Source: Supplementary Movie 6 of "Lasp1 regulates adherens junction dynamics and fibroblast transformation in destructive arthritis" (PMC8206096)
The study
The authors work with fibroblast-like synoviocytes (FLS), cells of the joint lining, from arthritis patients and from mice. hTNFtg mice overexpress human TNF and develop a destructive arthritis. The authors cross them with Lasp1 knockout mice and compare how the cultured cells migrate and contact one another.

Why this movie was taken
It is one of a pair on cell-to-cell contacts. This one should show cultured FLS from hTNFtg/Lasp1-/- mice; its partner, Movie 5, shows hTNFtg FLS with Lasp1 intact. The cells carry a lentiviral β-Catenin-Halo construct, made fluorescent with a TMR ligand, so bright signal reports tagged β-catenin, a component of cadherin-based contacts. Single greyscale panel, live confocal imaging at 37 °C. The paper states one image every 5 min for one hour, but the file has 43 frames, more than that would give, so the real timing is unsure. No clock, label or scale bar is seen in the first and last frames. Genotype is taken from the file order and caption.

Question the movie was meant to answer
How is β-catenin arranged where these cells meet, and does that arrangement change over time?

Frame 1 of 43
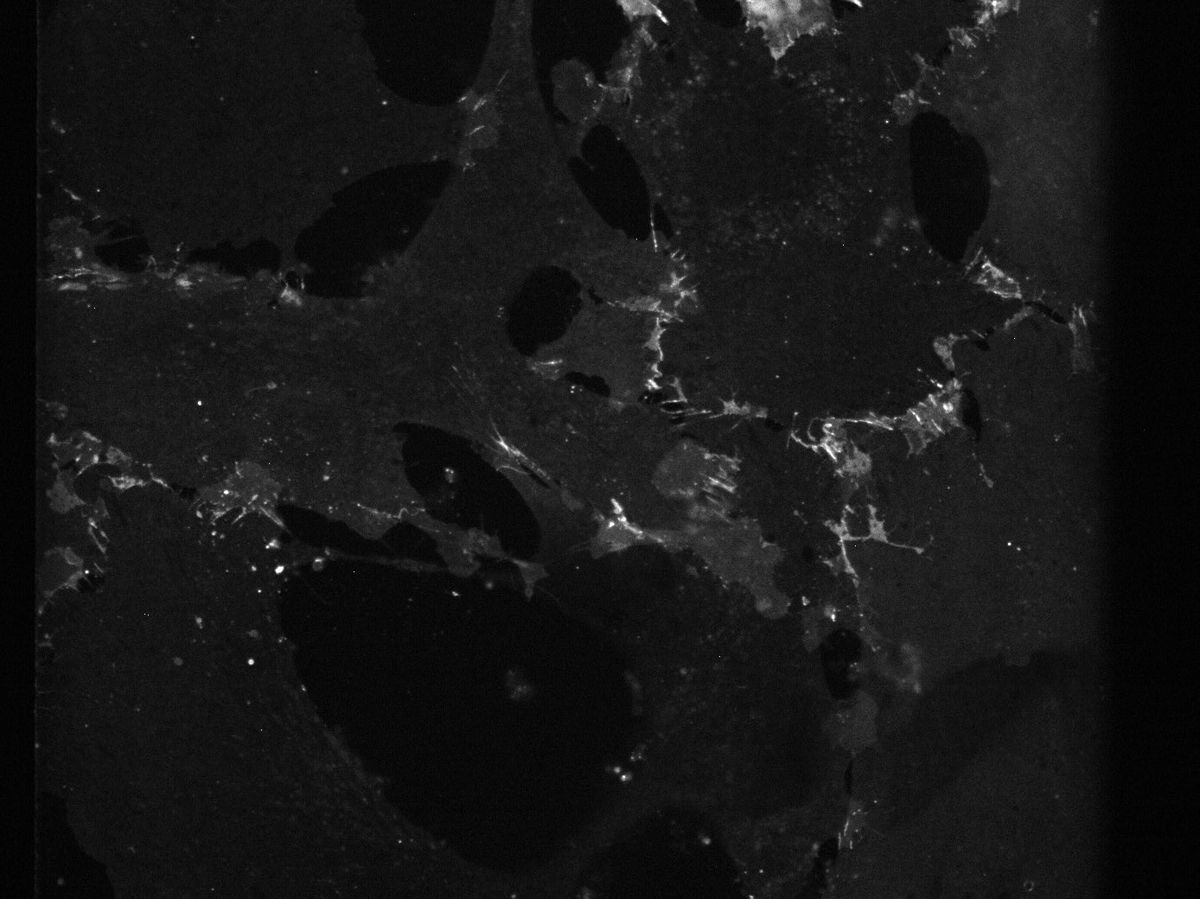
These are fibroblast-like synoviocytes, the mesenchymal cells that line joints and, in TNF-driven arthritis, become invasive and destroy cartilage. They hold on to one another through cadherins, including cadherin-11 and N-cadherin (PMC11928650). β-catenin binds the cadherin tail and, through α-catenin, couples it to actin, so the tagged protein should concentrate where cadherins cluster. Lasp1 is an actin-binding adaptor; by the file order these cells lack it, and the movie asks how junctions are arranged and remodelled without it.

Here the cells are broad, thin and nearly confluent, leaving sharp-edged dark openings between them that are probably bare substrate, although non-expressing cells could also look dark. Tagged β-catenin is faint through the cell bodies and enriched at borders, but the junctions are patchy. Some stretches form a jagged, nearly continuous seam, while others break into short parallel streaks lying across or oblique to the border. In endothelium, similar discontinuous junctions sit at the ends of stress fibres and increase with TNF (PMC2845098), so actin bundles probably pull on these clusters too. Broader, evenly lit patches beside the streaks are probably overlapping lamellae, and thin branched processes reach across a neighbour. Scattered puncta may be vesicles carrying internalised cadherin complexes. One frame cannot tell which contacts are maturing or coming apart, nor what Lasp1 loss changes.

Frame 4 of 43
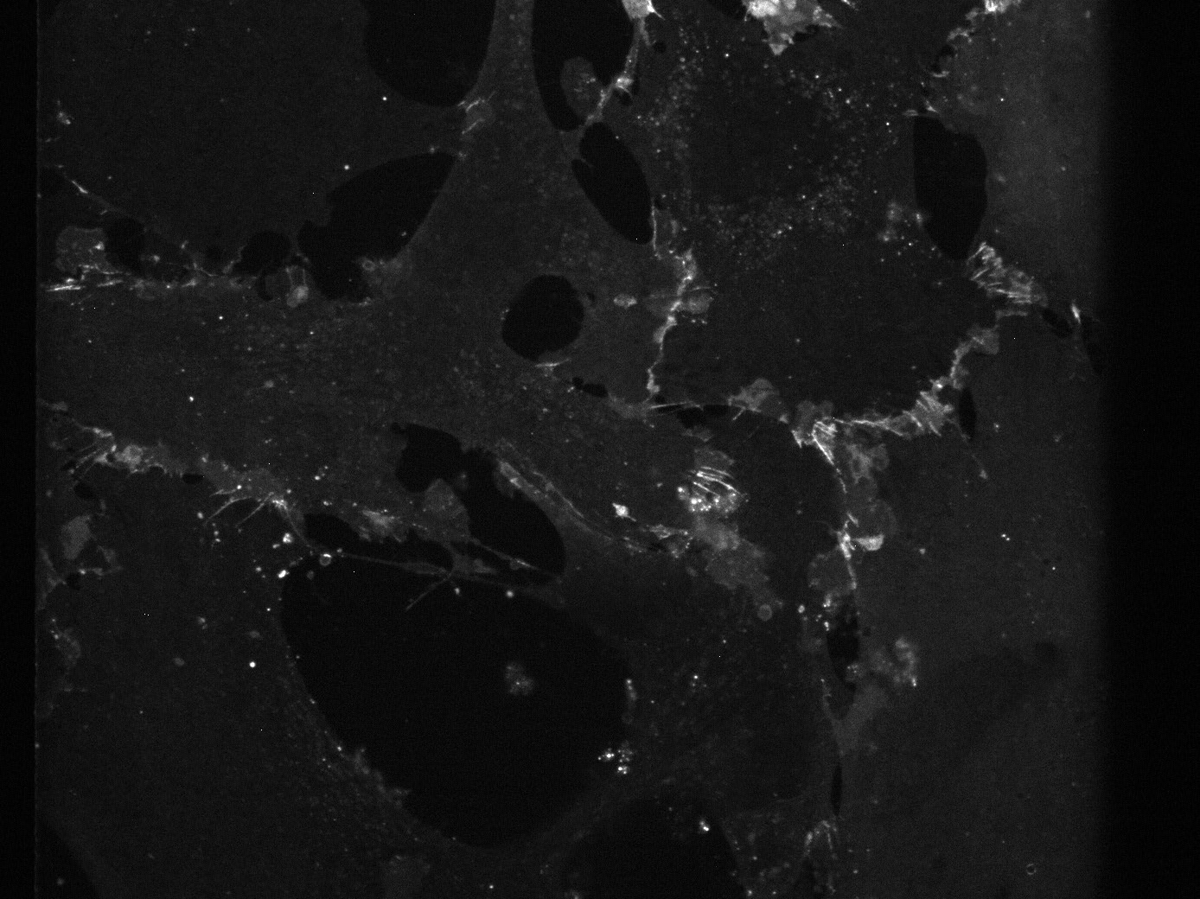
The synoviocytes are rebuilding their contacts faster than they move: the large openings and cell positions mostly hold, while β-catenin is rearranged along nearly every border. At the central junction, the jagged seam with side spurs becomes a thinner, smoother, nearly continuous line, probably as protrusions withdraw and cadherin clusters merge under actin tension.

Further along, the branched process lying over a neighbour shortens step by step to a stub, while small, evenly lit lamellae spread beside that border. Retraction and new overlap are therefore happening side by side.

In the central overlap patch, the broad sheet signal shrinks, the parallel streaks become brighter and curved, and round puncta gather at one end. This could be a contact being condensed by contraction, with some complexes internalised, though the puncta could also be remnants of the withdrawing membrane. A lamella also enters the lobed opening nearby. What Lasp1 loss contributes still needs the partner movie.

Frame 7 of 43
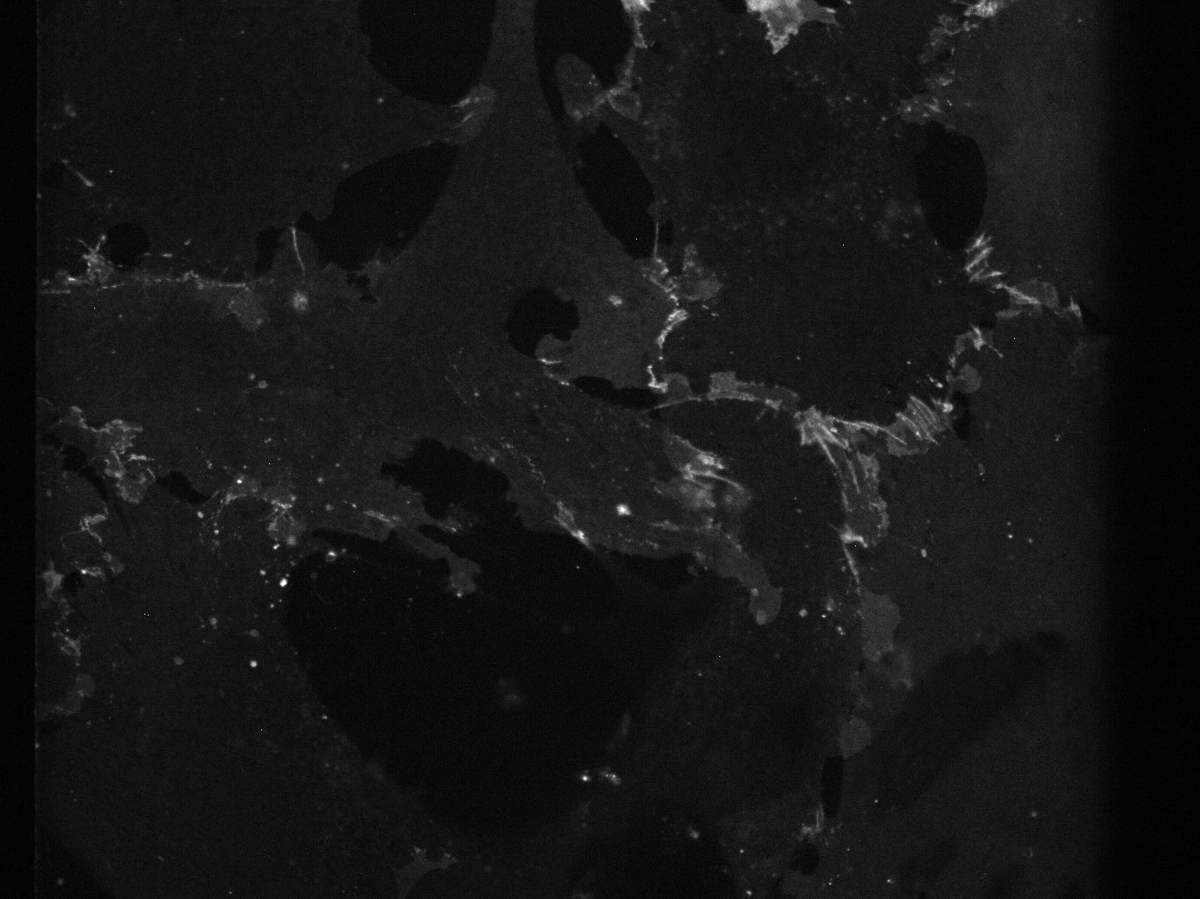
The synoviocytes now lose a contact in one place while extending overlaps in others. Between the two central openings, the lower cell's pale margin and the bridge beside it disappear, mostly within one frame interval, and the openings merge. One faint strand stays stretched across the newly bare ground, as a retraction fibre would. The central cell's border there keeps only short β-catenin streaks and becomes a ragged, free lamellar edge. Probably the lower cell let go and recoiled; the image softens at that moment, but the openings stay merged when it sharpens again.

Elsewhere, a lamella advances into the round opening, leaving a crescent, and another covers a slit along the right-hand border. Near the three-cell meeting point, that border widens from a thin seam into an overlap strip with long parallel streaks, consistent with cadherin clusters aligning along actin bundles. The central seam, smoother earlier, becomes kinked and spurred again above a widening gap, so that smoothing was not lasting maturation.

The overlap patch's puncta fade in one interval together with those across the neighbouring cell, so focus may explain their loss, and the internalisation reading weakens.

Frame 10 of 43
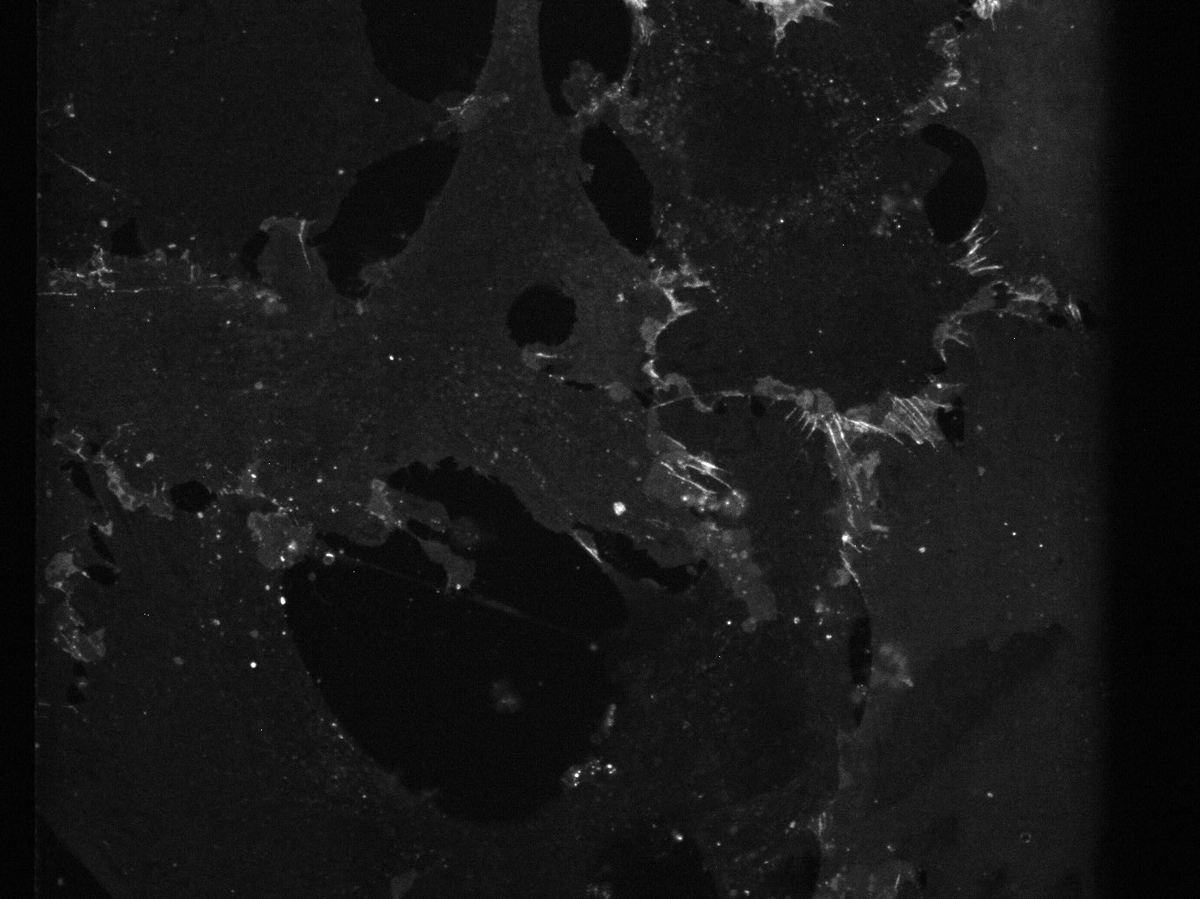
The synoviocytes treat broad overlaps as temporary while their streak-like junctions persist. The lamella that had entered the round opening withdraws within one interval, and the one covering the slit along the right-hand border recedes more gradually, reopening a longer gap. Meanwhile, a new lamella enters the oval opening near the upper right border, so protrusion continues elsewhere.

Around the three-cell meeting point, the diffuse overlap signal shrinks while the β-catenin streaks grow more distinct, with a fan of short spurs beside them. The neighbouring ladder of parallel streaks lasts throughout, even as a gap opens at its end. Cadherin clusters there are probably held in line by tensed actin bundles, though actin is not labelled. The seam leading to this point loses its broad overlap and opens small holes, and the left-hand seam becomes more fragmented.

Puncta reappear beneath the central overlap's streaks, but also elsewhere in the cells, so internalisation and a focus change both remain possible.

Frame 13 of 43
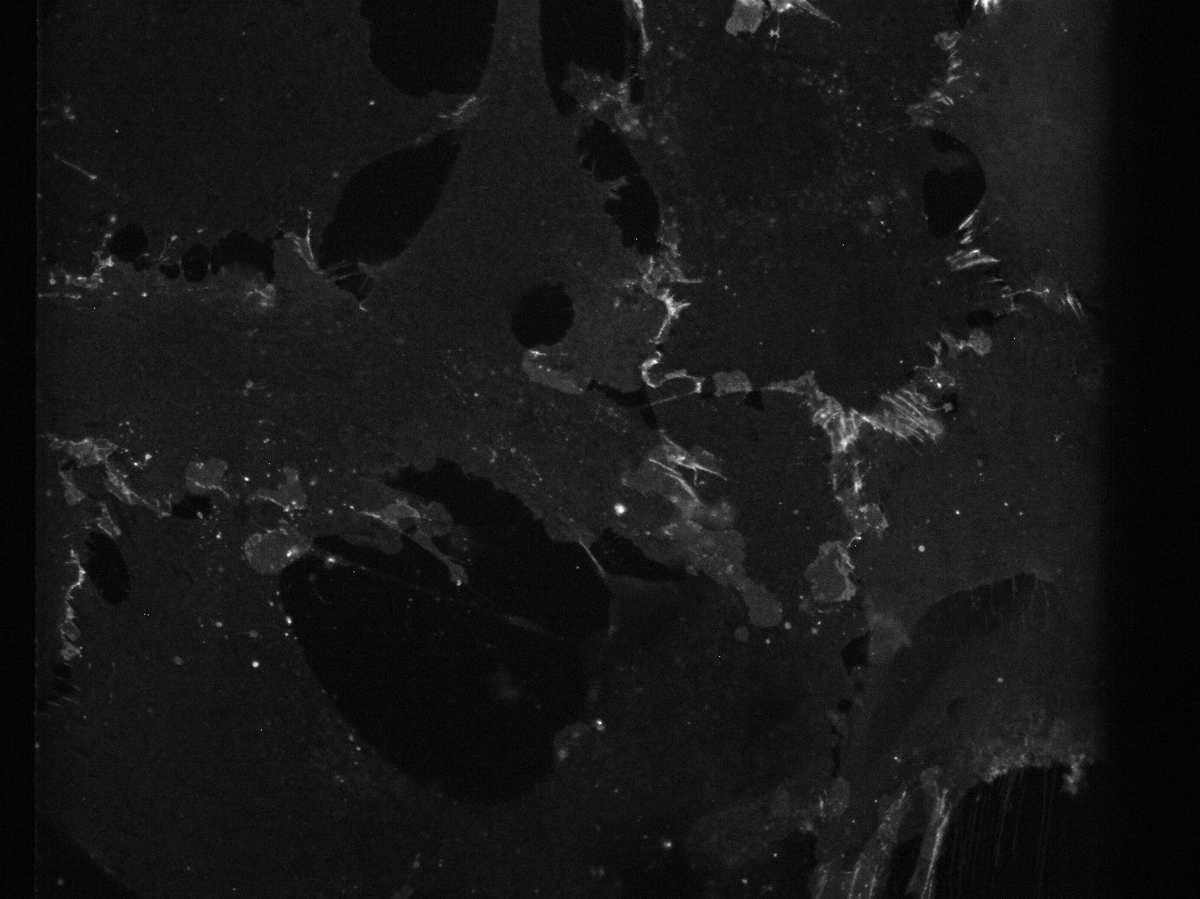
The synoviocytes suddenly lose an anchorage in the lower right. Within one frame interval, a cell margin recoils into a thick, ragged arc, trailing fine parallel strands across newly dark ground. These are probably retraction fibres still stuck to the substrate, so stored contractile tension was likely released when the far side detached. Bright streaked bands appear beside the opening, and a faint cell margin further up shifts, with similar fine strands, suggesting that the pull spread through the layer. Part of the fast change could be a cell tearing rather than letting go.

My earlier view that streak junctions persist needs qualifying: below the three-cell meeting point, the long β-catenin streaks break into short fragments and patches, while the adjoining ladder survives. At their lower end, a rounded lamella spreads over the neighbour as the slit below shrinks, so contact is rebuilt as overlap.

Along the upper left seam, small holes open and widen into a row, leaving narrow bridges where adhesion holds.

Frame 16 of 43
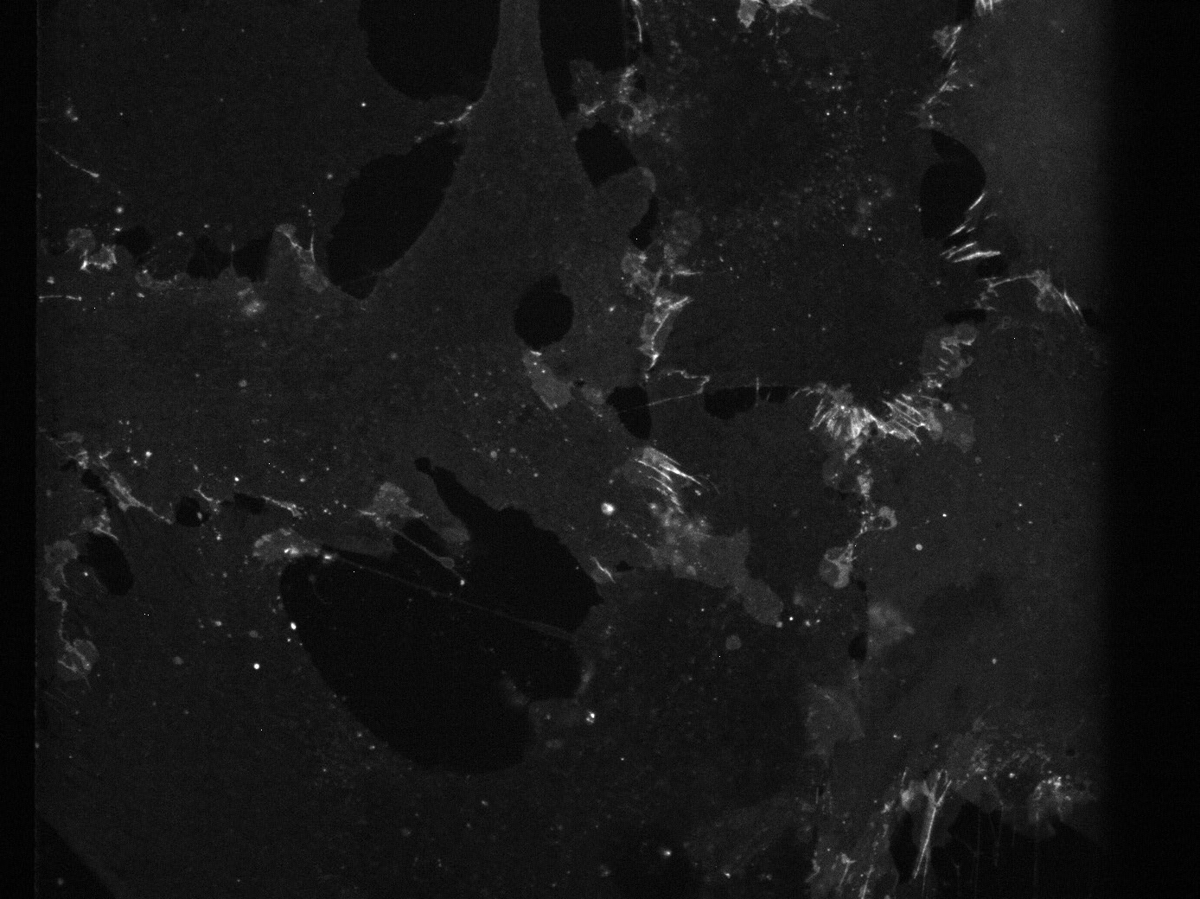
The synoviocytes are now repairing the losses: the recoiled margin in the lower right re-spreads. Its thick β-catenin-rich arc loosens into puncta and uneven patches as the edge advances over bare ground and fewer strands remain exposed. An edge able to spread again so soon fits release and recoil better than a fatal tear. A lamella also grows over the nearby slit-like border, covering most of its holes.

Elsewhere, the central cell extends a lamella stepwise across the oval opening on the near side of the upper central cell, above the central seam, until it meets that neighbour and splits the opening in two. Margins of the large lower opening creep inward, closing its side slit.

Contacts under tension behave differently. The strip leading to the three-cell meeting point thins, then gapes, leaving fine bridges, while β-catenin at the meeting point sharpens into a fan of streaks. Pull is probably concentrating on the remaining adhesions, though no force is measured. The rounded lamella below shrinks before partly re-expanding, so the overlap I read as rebuilding was not stable.

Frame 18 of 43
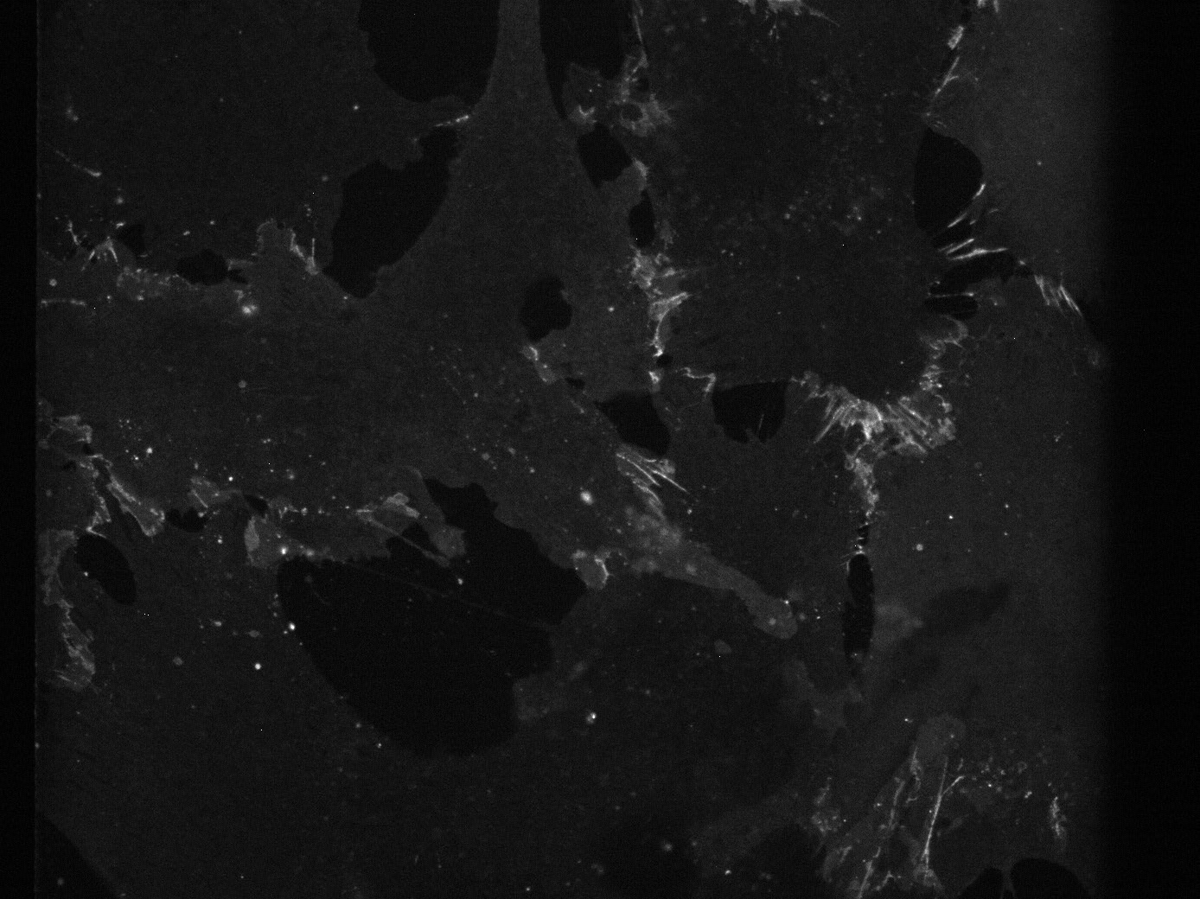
The synoviocytes keep re-covering bare ground while the stretched borders on the right give way. Below the three-cell meeting point, the rounded lamella is lost within the last frame interval and the slit under it lengthens into a gap, leaving only fine β-catenin-positive bridges at its upper end. This supports reading that overlap as weakly anchored.

Along the strip leading to the meeting point, the long thin strand spanning the border also disappears, and both holes widen. Higher on the upper central cell's right-hand border, beneath the right-hand oval opening, a second ladder of streaks persists while gaps open between its rungs. These streaks now look like tethers between separating edges, probably where actin tension concentrates on the remaining cadherin clusters. The first ladder, next to the meeting point, stays closed as part of the fan.

In the lower right, the re-spreading margin covers most of the opening and its retraction fibres, and its β-catenin-rich arc disperses further. Lamellae also creep into the large central opening and fill some holes in the upper left seam. The central overlap narrows into a tongue while its streaks remain, again separating durable streaks from changeable sheets.

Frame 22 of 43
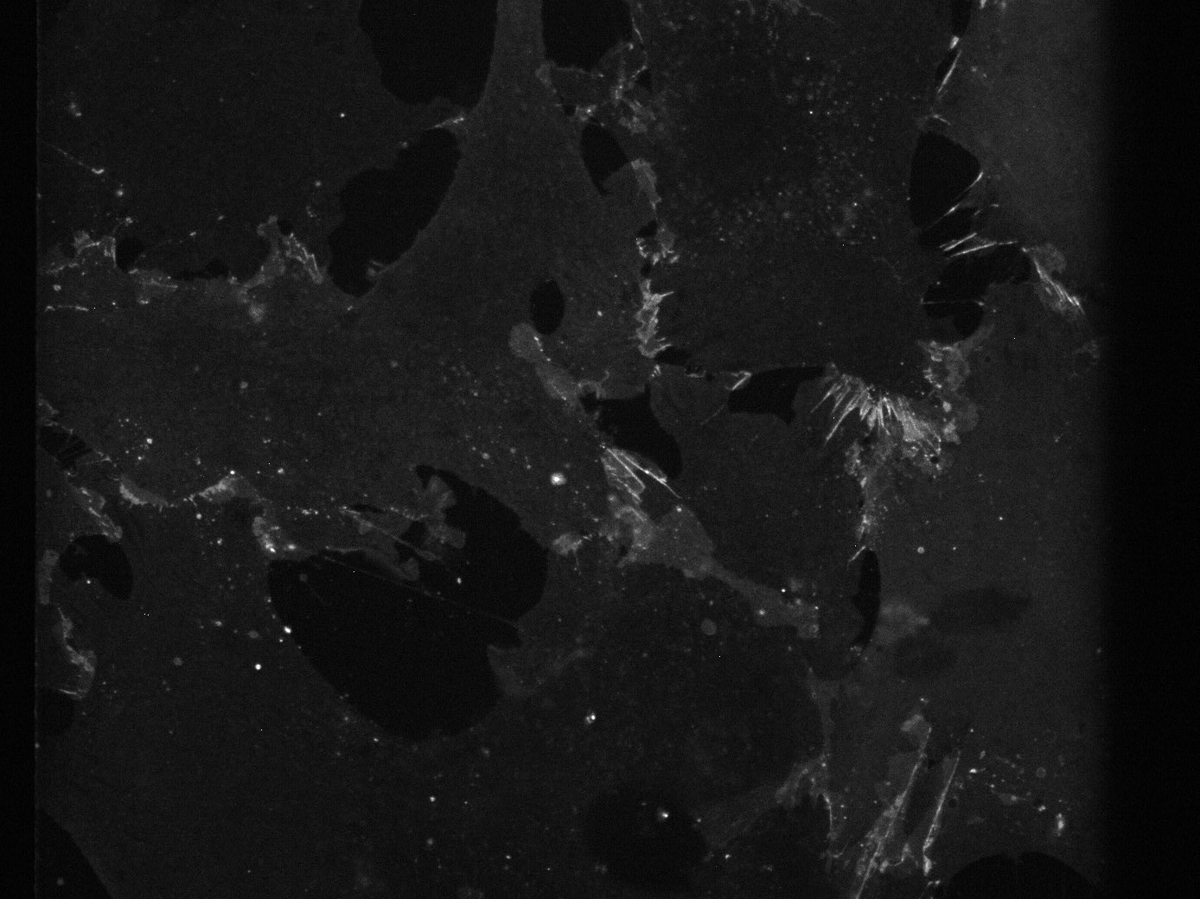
The synoviocytes now combine re-sealing with local separation, so my view that the right-hand borders were simply giving way was too broad. Below the three-cell meeting point, the bridged gap closes and the slit shortens and narrows. At the meeting point itself, tangled β-catenin resolves stepwise into a fan of longer, separate streaks, probably cadherin clusters drawn into line by actin bundles. The opening beside it is covered from one side by a lamella, yet unzips along the upper cell's edge, perhaps as that edge pulls taut.

The upper ladder's gaps enlarge further, leaving one thin tether across the lowest, while a small overlap forms at its outer end. On the far left, a jagged seam opens into a gap crossed by parallel bridges.

In the central overlap, streaks lengthen and straighten while a lamella spreads beside them. The large opening shrinks by marginal creep. Lower right, diffuse overlap recedes and its streaks remain, again the more durable element. In the lower cell, away from its contacts, a soft-edged patch without β-catenin signal enlarges by about half.

